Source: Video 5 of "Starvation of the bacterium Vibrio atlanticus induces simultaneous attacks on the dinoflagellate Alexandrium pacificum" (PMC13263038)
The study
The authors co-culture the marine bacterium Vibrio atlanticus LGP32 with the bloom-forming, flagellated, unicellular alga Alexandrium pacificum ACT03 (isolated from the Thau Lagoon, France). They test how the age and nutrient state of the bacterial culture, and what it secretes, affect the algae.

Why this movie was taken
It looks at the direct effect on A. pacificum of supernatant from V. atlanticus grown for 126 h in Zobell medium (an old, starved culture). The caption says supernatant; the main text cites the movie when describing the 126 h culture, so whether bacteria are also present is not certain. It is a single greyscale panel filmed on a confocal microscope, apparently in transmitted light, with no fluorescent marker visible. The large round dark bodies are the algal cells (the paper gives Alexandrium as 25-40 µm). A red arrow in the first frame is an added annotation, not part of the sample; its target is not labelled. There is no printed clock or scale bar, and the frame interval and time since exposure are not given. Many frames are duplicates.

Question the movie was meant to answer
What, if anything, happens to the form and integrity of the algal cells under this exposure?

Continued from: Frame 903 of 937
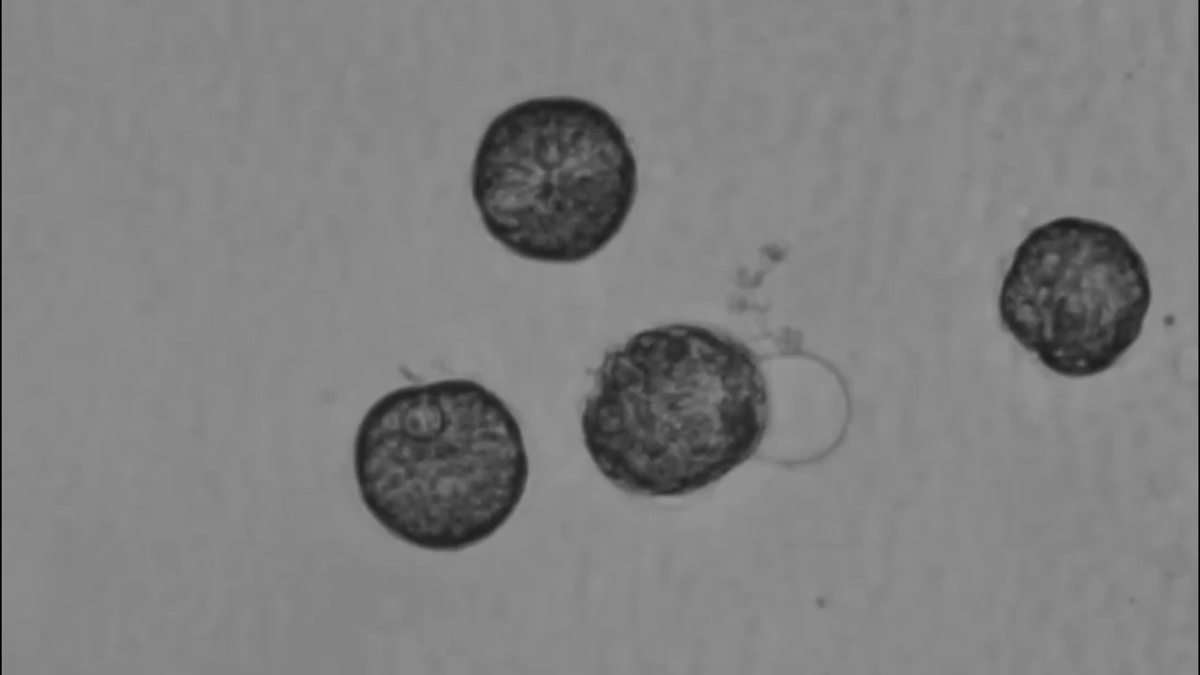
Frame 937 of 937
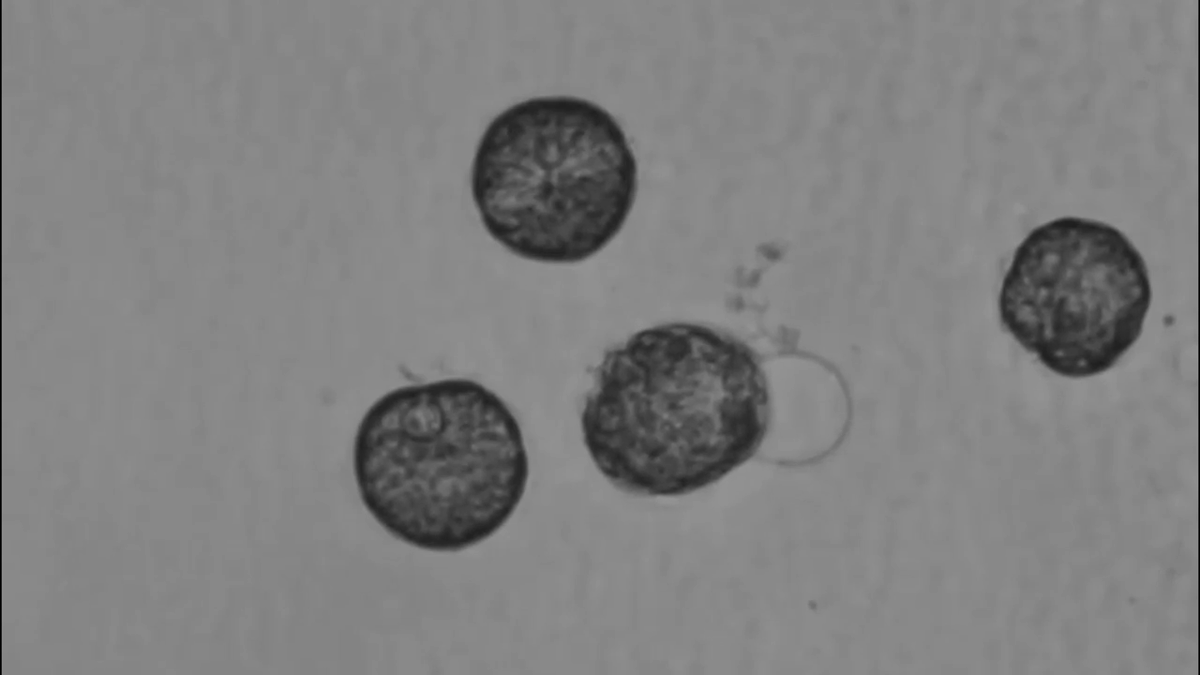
In this earlier stretch, the damaged alga is still holding together, with no step towards lysis. Its bleb keeps its size, clear interior and thin outline, its chloroplast-rich clumps stay in place, and no vesicles or contents escape. Its area rises by less than 1% while the neighbours stay constant, so at most a little fluid enters and the membranes still hold. A loose speck below the cell drifts slightly and the particle chain barely shifts, so weak flow persists without disturbing the cell or its bleb. The three neighbours stay compact and intact.

The stretch adds no later stage, but it shows that the bleb was already formed before the first frame. The outcome remains that of the main sequence: slow swelling, cortical breach beside the bleb, loss of vesicles, slow disintegration, then bleb collapse. Weakening of the envelope by secreted enzymes or other membrane-active compounds would fit this order. However, this cell was already injured when filming began, three neighbours survived and others swam, so the movie alone cannot establish the supernatant as the cause.

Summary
*Alexandrium pacificum* holds its cytoplasm inside membranes braced by cellulose plates, and here one cell loses that containment in stages. No clock is given, so times are frame numbers. At frame 1 this alga already carries a clear bleb and clumped contents. It swells slowly, by about 5% in area by frame 213, while its neighbours do not, and a translucent rim widens, probably as the envelope lifts. At 221 its upper corner yields abruptly, exposing a pocket of granules; the corner becomes ragged by 239, and by 357 vesicles lie outside, probably driven out by internal pressure. The body loses about an eighth of its area, and to 693 its chloroplast-rich remains break into coarse clumps inside loosening sheets. The bleb survives beside the breach, fades and enlarges, then collapses within frames 803–809, after which the remains stay passive. Three neighbours keep continuous margins throughout. Other algae swim through early and late, and one shoves a resting neighbour (709–717) without visible injury. From 903 the recording almost certainly jumps back, probably to shortly before frame 1.

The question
The movie answers partly. It clearly shows that an alga under this exposure can lose its integrity: blebbed, swelling but holding its contents (frames 1–219), yielding and expelling vesicles (221–357), disintegrating (to 693), then losing its bleb (803–809). It also shows that this was not the general outcome during filming, because three resting cells stayed intact and at least one swam late on (689–725). It does not show that the supernatant was the cause: the cell was injured at the start, no untreated control appears and exposure time is unknown. No swarm of small moving cells surrounds it, unlike the attacked cell in the companion movie with bacteria, though a few bacteria, or bacteria inside the particle clusters, would be missed. Weakening of the envelope by secreted compounds fits. In *A. tamarense*, an algicidal marine bacterium's supernatant caused cytoplasm separation, wall disintegration and release of contents over a day or more (PMC4304249). Osmotic or handling damage, or stress-induced shedding of the theca (ecdysis, PMC9959387) that went wrong, remains possible.

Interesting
1. The cell swells slowly, then fails in a jump. This suggests water entry against a cortex that gives way at one weak point. I am confident of the order, less so of the cause. Varying osmolarity, with cellulose and membrane stains, would show whether pressure or plate damage sets the time of failure.

2. Neighbouring cells differ sharply: one lyses while others stay intact or swim. Plate condition, cell-cycle stage or prior injury could set susceptibility. The difference is clear, its cause unknown. Tracking many cells from before exposure, with viability and cellulose stains and a fresh-medium control, would test this.

3. The bleb outlasts the cortex beside it, yet it is not static: its outline loses about a third of its contrast from frame 1 to 693, while neighbouring edges change little, and its estimated volume grows by roughly a quarter between about 475 and 687, before it collapses. Its contents may dilute as fluid enters, through its own membrane or from the breached cell. The fading is clear, the volume approximate because its base is hidden. A small impermeant fluorescent tracer with a membrane dye would show whether it leaks or connects to the cytoplasm.

